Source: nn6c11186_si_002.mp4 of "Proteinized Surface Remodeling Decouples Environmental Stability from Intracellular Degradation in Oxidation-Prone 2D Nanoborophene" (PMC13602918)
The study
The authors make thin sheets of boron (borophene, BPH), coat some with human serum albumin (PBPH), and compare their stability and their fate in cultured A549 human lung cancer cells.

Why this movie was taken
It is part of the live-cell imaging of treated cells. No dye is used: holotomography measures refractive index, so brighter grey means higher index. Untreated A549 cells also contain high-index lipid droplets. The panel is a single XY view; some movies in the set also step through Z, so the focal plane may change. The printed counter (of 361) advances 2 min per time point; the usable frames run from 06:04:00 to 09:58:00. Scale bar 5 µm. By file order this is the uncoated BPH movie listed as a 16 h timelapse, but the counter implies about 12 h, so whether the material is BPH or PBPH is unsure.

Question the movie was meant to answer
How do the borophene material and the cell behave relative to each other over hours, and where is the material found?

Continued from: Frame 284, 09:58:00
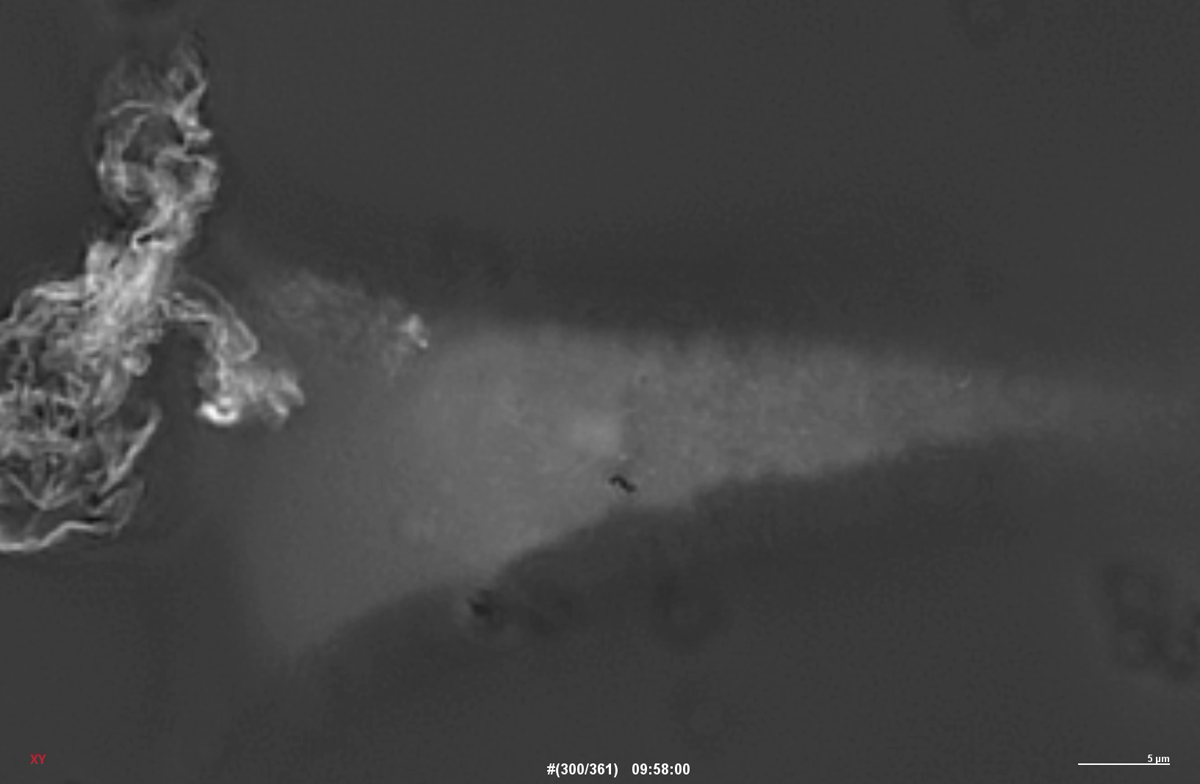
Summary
This A549 cell crawls while its surface catches and moves attached particles. From 06:04 to 07:26 its nucleus moved about 5 µm toward the long arm, while a ruffled front formed and the broad side drew in. The nuclear envelope and nucleoli looked intact while in focus.

Around 06:10 the front met a dark-cored speck, which then travelled rearward at about 0.7 µm/min and later at about 0.2 µm/min. Retrograde actin flow probably carried it over the upper surface. The dark speck followed there from 07:32, probably the same one, moved intermittently, stalled, turned and sometimes reversed. A bright cluster also crossed the upper surface from the upper toward the lower flank (07:36–09:28).

From 06:52, higher focal planes showed a crumpled mass at the rear, bridged to a patch on the cell. Its apparent opening and closing from 07:36 is not refolding: one moment at two depths shows both forms, and the same few fold patterns recur for two hours. The mass rocks about a foot that stays fixed on the cell, while some changes are focus steps (07:36, 09:32). The cell kept its outline, without visible blebbing or rounding.

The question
The movie answers this partly. Candidate material lies on the substrate, at the cell edge and on the upper surface (06:04–06:52, 07:26), and the rear mass stays attached while rocking (08:12–09:58). Loose sheets of the same texture drift past (07:16, 08:26). The cell migrates early and moves some specks rearward (06:10–07:26, 08:06), but one speck at its front was not captured (06:34–06:50).

No engulfment was seen. Uptake cannot be excluded, because later frames view mainly the upper surface and index cannot separate borophene from lipid droplets. The mass's identity, its coating and lasting toxicity remain unresolved: it is bright where the specks are dark-cored, there is no chemical label or identified untreated control, and the nucleus is out of focus late on.

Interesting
1. Contact did not guarantee capture: one speck was carried rearward while another stayed put. Adhesion to the membrane may compete with adhesion to the substrate. I am fairly sure of the difference, less of its cause. Imaging F-actin and membrane in 3D, with Arp2/3 or myosin II inhibition, would test actin-driven carriage.

2. The rear mass keeps its folds yet tilts, often within two minutes, then returns to the same pattern. I am fairly sure that the pattern is conserved, because sections over an hour apart match closely. What rocks it is open: passive motion in the medium is likely, but cell pulling could contribute. Full Z-stacks with flow control, and fixed cells for comparison, would test the cause; Raman mapping would test its identity.

3. The cell slowed after about 07:26: its rear advanced only about 1 µm by 08:06 and then hardly moved. The attached mass might act as a drag, or migration may simply have paused. Confidence is low, because the nucleus was no longer resolved, although its diffuse glow still crept toward the arm. Tracking many cells with and without attached sheets at constant depth, or detaching the sheet, would test this.

